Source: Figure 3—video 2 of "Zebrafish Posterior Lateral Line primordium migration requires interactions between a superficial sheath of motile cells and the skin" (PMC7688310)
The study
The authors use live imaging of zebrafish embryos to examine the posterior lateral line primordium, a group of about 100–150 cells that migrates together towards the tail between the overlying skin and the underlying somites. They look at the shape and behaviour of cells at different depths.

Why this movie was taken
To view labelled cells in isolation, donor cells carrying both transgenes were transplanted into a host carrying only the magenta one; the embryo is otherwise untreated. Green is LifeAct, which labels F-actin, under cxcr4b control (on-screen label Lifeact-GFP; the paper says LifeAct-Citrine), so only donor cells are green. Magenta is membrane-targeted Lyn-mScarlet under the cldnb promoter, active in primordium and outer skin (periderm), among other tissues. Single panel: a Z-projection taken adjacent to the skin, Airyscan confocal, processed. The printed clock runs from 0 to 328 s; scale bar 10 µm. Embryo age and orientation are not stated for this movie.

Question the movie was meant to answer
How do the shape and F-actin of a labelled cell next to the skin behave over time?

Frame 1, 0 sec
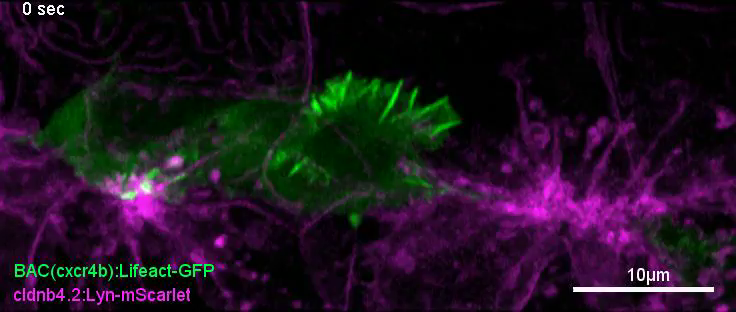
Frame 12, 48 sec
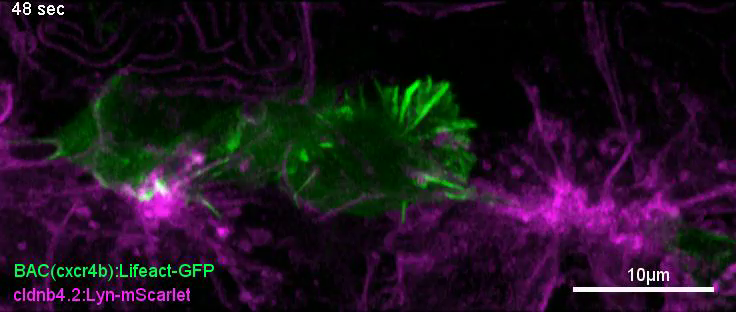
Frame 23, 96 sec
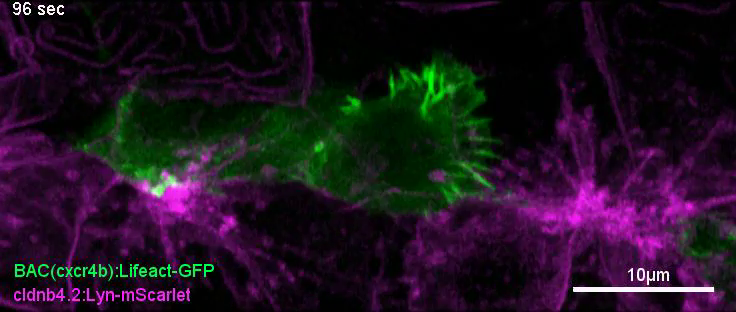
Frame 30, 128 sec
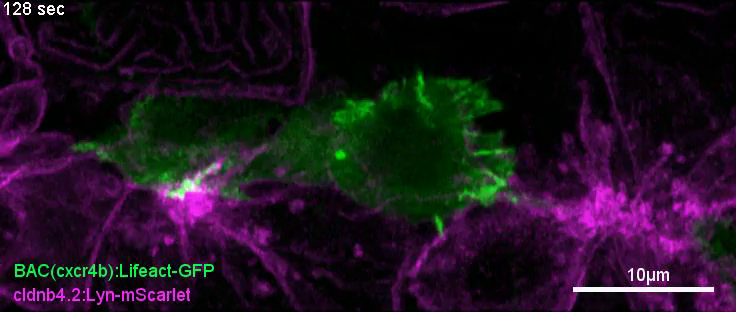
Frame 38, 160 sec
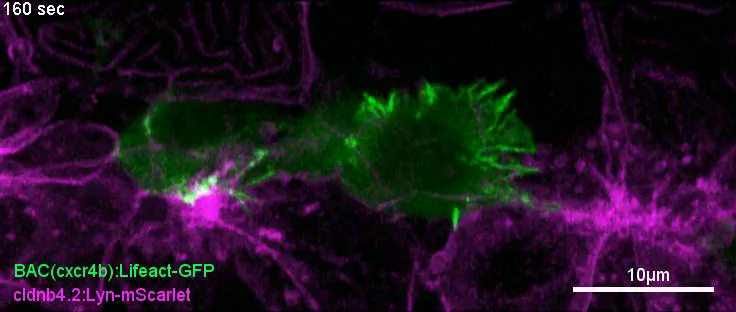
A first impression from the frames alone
F-actin see-saws between rear-facing and forward protrusion before becoming mostly forward. Rear-shoulder bundles are strong at 0 s, nearly absent at 64-88 s, return at 96-128 s and 152-184 s, then vanish by 232 s as the forward web surges, with only small returns later. The body moves forward throughout, so protrusion direction and displacement are only loosely coupled. Inference: competing sites may share a limited pool of actin or activators, or the cell may be carried by neighbours while it repolarises.

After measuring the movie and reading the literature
Actin bursts alternate between cell's rear and front
In one skin-facing cell of a migrating zebrafish cell group, three episodes of rear-shoulder actin each came with lower actin at the pooled front, while the cell moved steadily forward; no second skin-facing cell could be measured.

The main gap comes first: this is one cell with three episodes. No second isolated superficial cell was found in the four other movies opened, and the one isolated basal cell measured showed no rear-front see-saw.

Superficial cells of the lateral line primordium crawl against the skin with actin-rich protrusions that, pooled over many cells, point mostly towards the tail. The question is whether one such cell keeps that polarity from moment to moment. This one does not.

After removing repeated frames, 42 images at 8 s remain. LifeAct bundles measured by angle around the nucleus show rear-shoulder episodes at 0-32 s, 96-128 s and about 152-208 s, with near-absence at 64-88 s and a dip at 136-144 s. After 232 s the rear is almost empty except for a small return at 296 s. The rear share swings between 0.01 and 0.33. Local nuclear and cytoplasmic brightness do not follow it. One correction to the first reader: the pooled front ends no stronger than in the first minute; its signal moves from the upper to the lower flank.

Rear and pooled front are anticorrelated for every rear sector and threshold tried (rho -0.64 to -0.93). The relation is weak for the upper or lower front alone. Part of it is geometry: a dorsal group of bundles stays nearly still against the skin while the nucleus overtakes it. Counting every other bundle, the relation is -0.69 up to 192 s, -0.03 after 168 s and -0.09 over the whole movie, -0.55 after removing slow trends. The second and third bursts start anew behind a gap, so left-behind bundles alone do not explain them. The follower donor cell abuts this shoulder and the membrane label is weak, so ownership is likely but not proved.

The nucleus advances at about 1.8 µm/min with no useful relation between rear share and speed, a weak test. Actin pool, Rac, tension and pulling by neighbours are all untested.

The paper shows this cell at three times as polarized; I found no alternation described in the parts read. Transient lamellipodia in all directions with later dominance of one are known in cultured cells, and competing actin fronts in neutrophils. What remains new is one in vivo example. The deciding test is the same measurement in about 20 isolated superficial cells, with bundles classed by birth place against the skin, then a Rac reporter.

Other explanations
1. Independent bursts that alternate by chance. For: three episodes; many sector pairs are negative; relation absent after 168 s. Against: surrogate p values for the pooled front. 27%.
2. Dorsal bundles left behind by forward motion, as full explanation. For: the dorsal group at x about 390-440 stays nearly still for 200 s while the nucleus overtakes it, so its angle drifts from about 30-50° to about 100°; this lowers the forward sum after 100 s. Against: rear-shoulder bursts lie further back and start anew behind a gap. 8% as full cause; a partial contribution is very likely.
3. Actin of the follower donor cell overlapping the shoulder. For: it abuts there and the membrane label is weak. Against: bundles follow the rounded outline of the front cell. 10%.
4. Focus, tilt or display scaling. For: thin projection; margin tilt not tested. Against: nucleus and cytoplasm steady. 5%.
Separate question, carried by neighbours while it repolarises: steady displacement fits, but neighbours, basal feet and forces are not visible. Cannot tell; compatible with any of the above.

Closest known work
Nearest opened: PMC3914813, Formation of Transient Lamellipodia (passages). In cultured cells lamellipodia repeatedly appear and retract in all directions, and one that is stabilised can set the direction; excitable dynamics are the model. Same: transient sites, then one dominant direction. Differs: culture and modelling, no steady displacement under skin.
PMC4900667 (passages): actin sites compete through membrane tension in neutrophils; competition of two sites is simulated. Same: competing fronts. Differs: mechanism tested there, not here.
PMC7688310 (source, opened): same cell and movie; reports pooled forward bias, not changes over time in one cell.
Abstract only: PMC13279283, PMC6704158. Three primordium searches showed no report of rear-front alternation, in titles and openings only.
Left as new: one in vivo example, in one superficial primordium cell, of rear protrusion episodes during steady tailward displacement.

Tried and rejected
Automatic nucleus tracking jumped and cut off late forward bundles; discarded. One statistics run returned no output and was rewritten. Leading-edge speed rejected because three images merged with other green signal. A conserved whole-cell F-actin budget was rejected: slope -1.7, and rear v all remaining bundles -0.09 over the movie. A lag between polarity and speed was sought and not found, a weak test because positions were hand-placed and smoothed. A regular cycle was rejected: rear peaks at 16, 120 and 160 s. The basal-cell test gave no support.

